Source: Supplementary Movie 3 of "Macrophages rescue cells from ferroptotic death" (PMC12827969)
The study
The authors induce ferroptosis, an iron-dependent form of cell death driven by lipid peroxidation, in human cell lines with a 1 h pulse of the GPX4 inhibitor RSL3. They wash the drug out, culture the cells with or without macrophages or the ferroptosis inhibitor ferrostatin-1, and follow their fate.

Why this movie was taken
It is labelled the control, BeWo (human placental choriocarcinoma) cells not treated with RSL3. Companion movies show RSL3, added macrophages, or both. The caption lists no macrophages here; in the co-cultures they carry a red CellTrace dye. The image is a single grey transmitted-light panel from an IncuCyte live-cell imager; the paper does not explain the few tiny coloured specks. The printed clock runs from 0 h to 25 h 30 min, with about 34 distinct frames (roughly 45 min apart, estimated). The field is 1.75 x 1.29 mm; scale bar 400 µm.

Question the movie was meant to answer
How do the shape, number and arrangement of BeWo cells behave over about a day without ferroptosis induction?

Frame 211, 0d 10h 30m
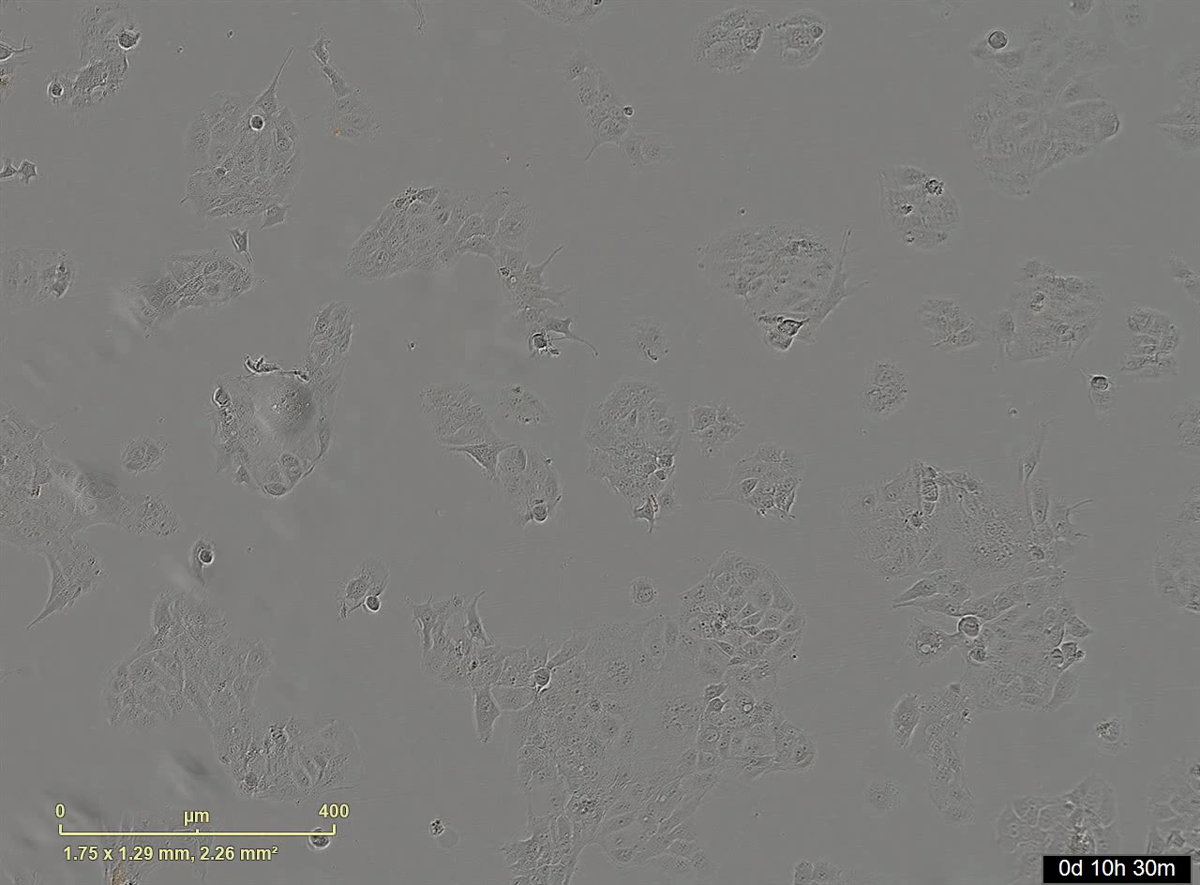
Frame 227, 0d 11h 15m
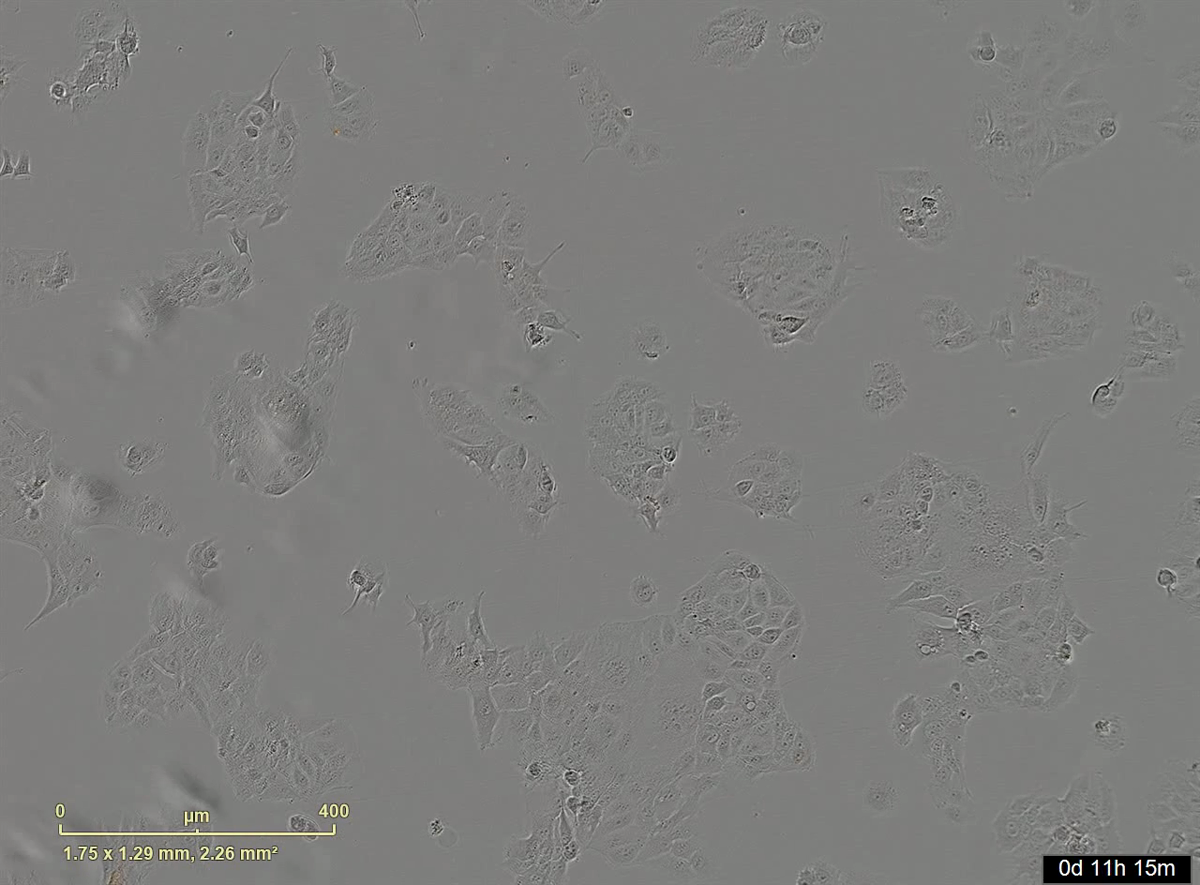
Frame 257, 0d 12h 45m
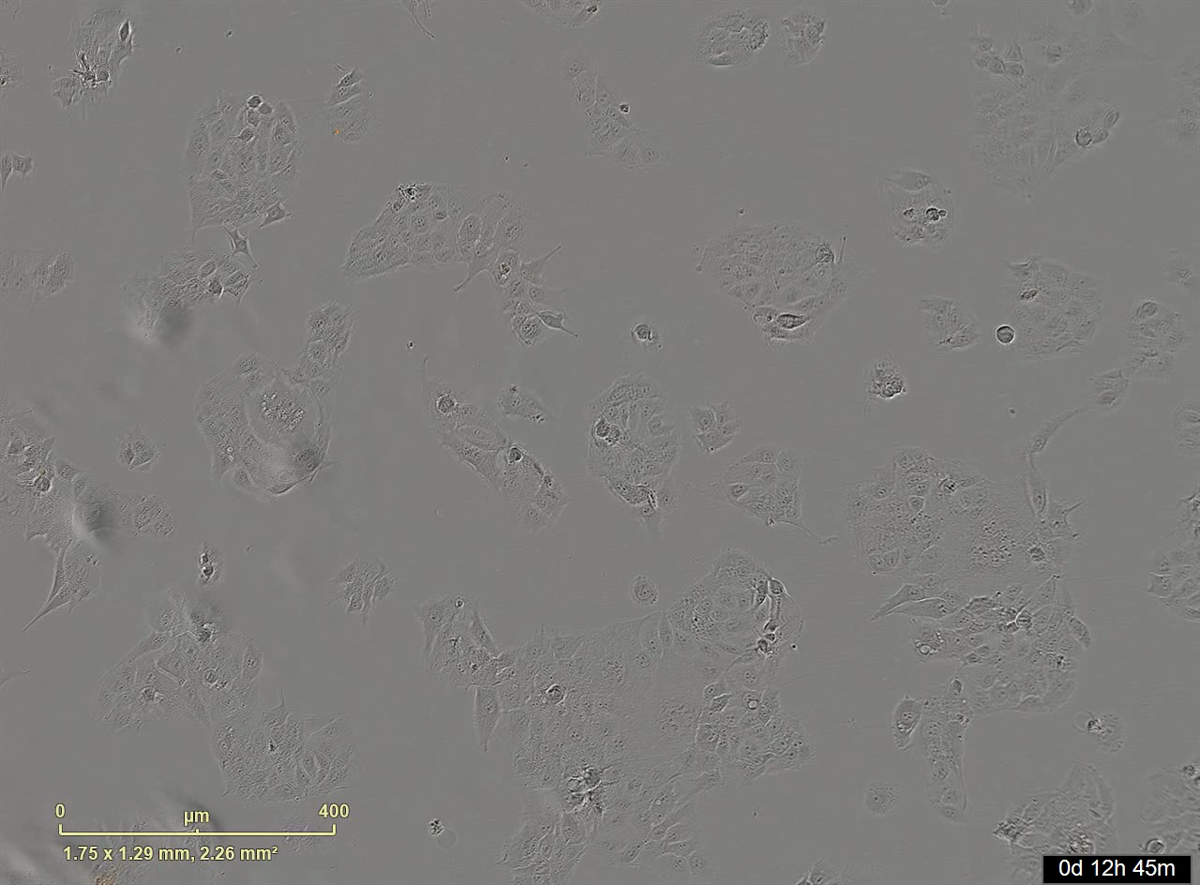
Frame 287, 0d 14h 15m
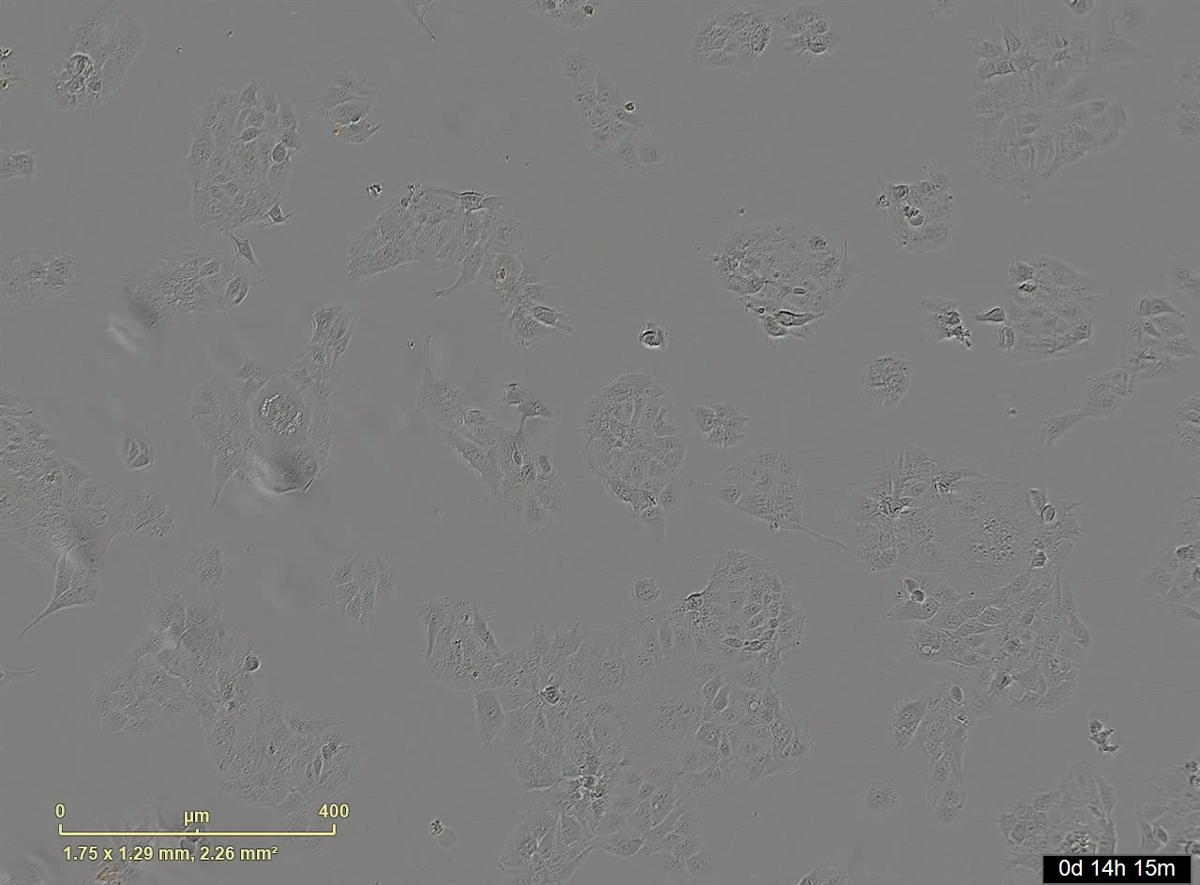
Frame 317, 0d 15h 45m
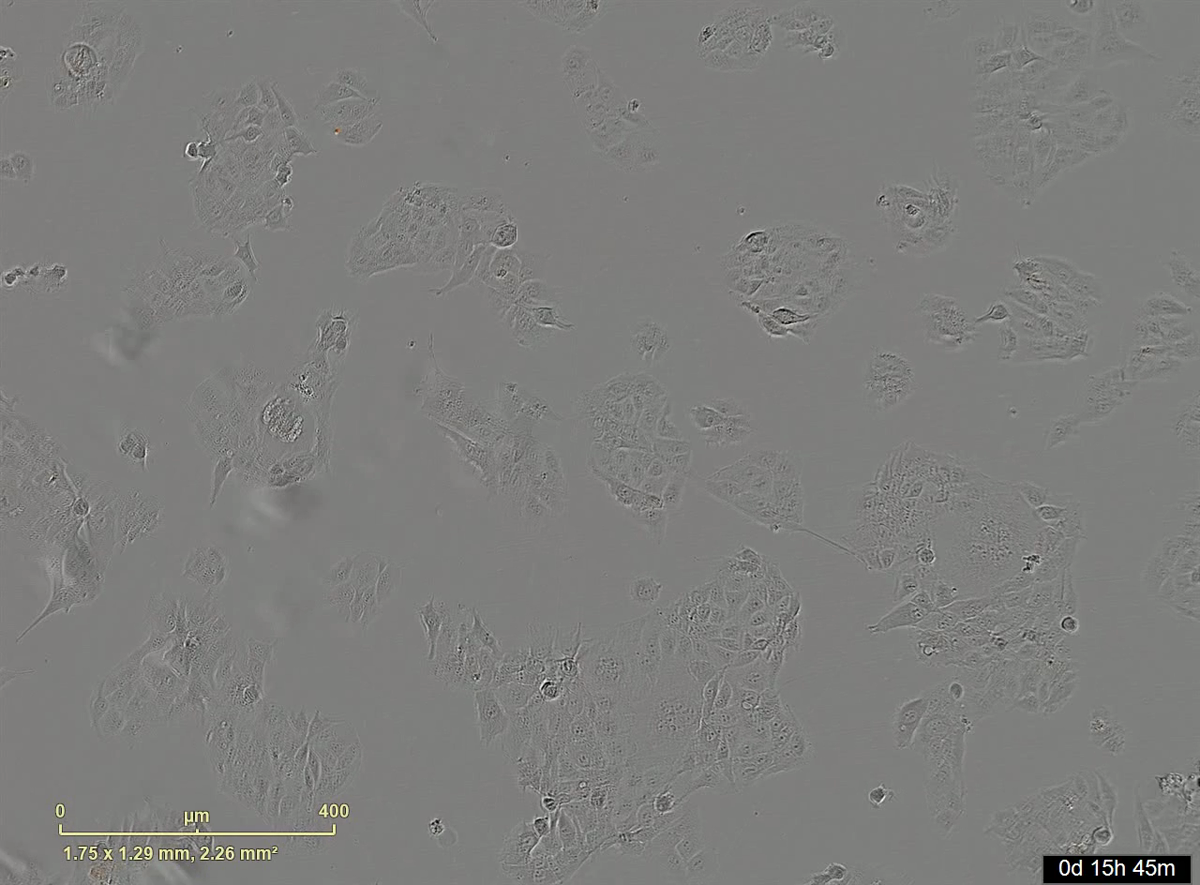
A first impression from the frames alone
A giant BeWo cell bordered by small cells fills with perinuclear vesicles over hours and survives. Seen: the cell is flat with a nucleolated nucleus early on. Bright vesicles appear around the nucleus by about 10 h 30 min, mass into a patch by 12-14 h, form a crescent by 15 h 45 min and a near-closed ring by 17 h 15 min. They persist to the end with an intact outline and no rounding or division. A second, similar cell is noted late in the large lower island. Known: lipid droplets, swollen endolysosomes and macropinocytic vacuoles can all look like this, and lipid storage can change ferroptosis sensitivity in other cells. Inference: this is a slowly built state of oversized, possibly polyploid or senescent-like cells, not acute death. The background does not predict it in an untreated control.

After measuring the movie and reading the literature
Untreated placental cancer cells slowly fill with vacuoles
In one control movie, 2 placental cancer cells (one giant, one ordinary-sized) built a collar of clear vacuoles around the nucleus over hours, while 2 other giant cells did not, so giant size alone does not explain it; what the vacuoles contain and whether the cells finally live are untested.

The observation is real, but it rests on two cells in one field. What the vacuoles are, and whether the cells finally live, cannot be tested here: there is no lipid, fluid-phase, lysosome, DNA or viability dye.

A broad flat BeWo cell with a nucleus about 39 µm across sits inside an island of small cells. For nine hours it is clear. Around 10 h bright dots appear near the nucleus; they become patches, then arcs, then a nearly closed collar by about 17 h, still present at 25.5 h. Contrast over the nucleus goes from about 9 to 28-31, while the field median moves from 4.5 to 6.4. It plateaus, falling slightly at the end. Values near 15 at f65-95 come from the cell edge, so images and not the number date the onset. The collar follows the nucleus and outlasts a floating out-of-focus object, so debris and focus are poor explanations.

Giant size alone is not the explanation. Of three giant cells examined, one has the collar. An ordinary-sized cell in the lower island goes through the same sequence from 18 h 45 to the end. The first reader's refuter, the state in small cells, is thus met in one cell. Small cells were not counted, so a higher risk in giants remains possible. Polyploidy and senescence are untested.

I favour fluid-filled vacuoles (about 55%) over lipid droplets (about 22%). The main reason is a single bean-shaped vacuole, about 28 by 11 µm, replaced by small ones within one 45 min step. It was measured by eye in one focal plane, automated outlining failed, and the small cell's vacuoles are all round, so this is weak evidence.

'Survives' means only that the giant kept its outline for about 15 h. Its nucleus looks squeezed and its footprint contracts; the small cell is rounding after 6 h. Published vacuolization deaths take days, and in RSL3+Fer1 a flat cell with a bright cluster broke down within hours. Slow death is not excluded.

None of four other movies shows a clean repeat; all carry drug or macrophages, and two confocal movies were not opened. The paper does not mention the state in the text read, and Fig. 3's control crop excludes the giant. Its mock treatment includes an hour in 1% serum, a possible trigger.

Spontaneous vacuolization and droplet-rich giant cancer cells (nearest) are known. What is left is a time course in BeWo and one ordinary-sized example: a new case of a known kind.

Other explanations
1. Lipid droplets / foamy polyaneuploid cell (about 22%). For: bright bodies, all round in the small cell; giant cancer cells under standard conditions are reported to hold more droplets (PMC8478749). Against: one non-round lumen and its sudden loss (n=1); 2 of 3 giants lack it and one ordinary-sized cell has it.
2. Slow non-apoptotic death (methuosis- or oncosis-like) not yet finished (about 18%; a fate that can overlap with the best explanation). For: squeezed nucleus, contracting footprint, small cell rounding; glioma cells with Ras-induced vacuoles lose viability over 4-6 days. Against: no rupture of the giant by 25.5 h. Not excluded.
3. Engulfed dead-cell remains (about 4%). For: neighbours round up, bleb or die near it at f200-215 and f307-409. Against: no inclusion is seen entering; dots appear at several places round the nucleus.
4. Debris on the cell or focus (about 1%). Against: the collar follows the nucleus and outlasts the floating object; field contrast barely changes. For: a floater did lie over the cell at f215-248, so the exact onset is blurred.
5. Giant size or polyploidy as the cause: 1 of 3 giants positive, 1 ordinary-sized cell positive. Neither necessary nor sufficient in this field; a raised risk in giants cannot be excluded because small cells were not counted and far outnumber giants.

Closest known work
NEAREST, opened by passages: PMC8478749, review: polyaneuploid cancer cells under standard conditions visibly carry more lipid droplets than adjacent cells, with phase-contrast and Nile red images of PC3. Same: untreated giant cancer cell with bright bodies. Differs: prostate line, stained lipid, still image. Left as new here: an hours-long time course in BeWo, and one ordinary-sized cell with the same state.
PMC5342458 (opened by passages): cytoplasmic vacuolization in cultured animal cells can be spontaneous or induced, transient or irreversible. It covers the general phenomenon; no BeWo case in the passages returned.
PMC4329815 (opened by passages): methuosis; phase-lucent vacuoles coalesce, death over days; induced by Ras or drugs.
PMC10669708 (opened by passages): senescent MCF7 cells survive with one empty-looking vacuole for 12-15 h, then it shrinks, after engulfing a neighbour.
Abstract only: PMC10803372 (reversible endolysosomal vacuoles after PIKfyve inhibition); PMC11542918 (giant macropinocytic vacuole and survival).
Searches for BeWo/trophoblast vacuoles and giant cells showed no such time-lapse; they match titles and abstracts only, so an unremarked figure could exist.

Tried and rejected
Automated outlining merged vacuoles (solidity 0.2-0.67), so sizes are by hand. Contrast alone could not date onset (f65-95 edge effect). Bright neighbour at f307-409: appears suddenly, blebs and shrinks, read as a dying cell. Foamy patches at (763,696) and (395,250): abrupt blebs, one with a large clear bleb, read as death. RSL3+Fer1: a flat cell gains a bright cluster at f230-245 and breaks down by f365, which speaks against assuming such cells survive; round vesicular bodies look dead; one spread cell near (105,155) keeps a few large vacuoles through much of the movie. Control+macrophages candidate near (548,398): blebbing, ballooning cell. The rounding giant at (980,535) looks split in two halves at f170 and like one very large cell by f260; failed division is possible but was not tracked or tested.

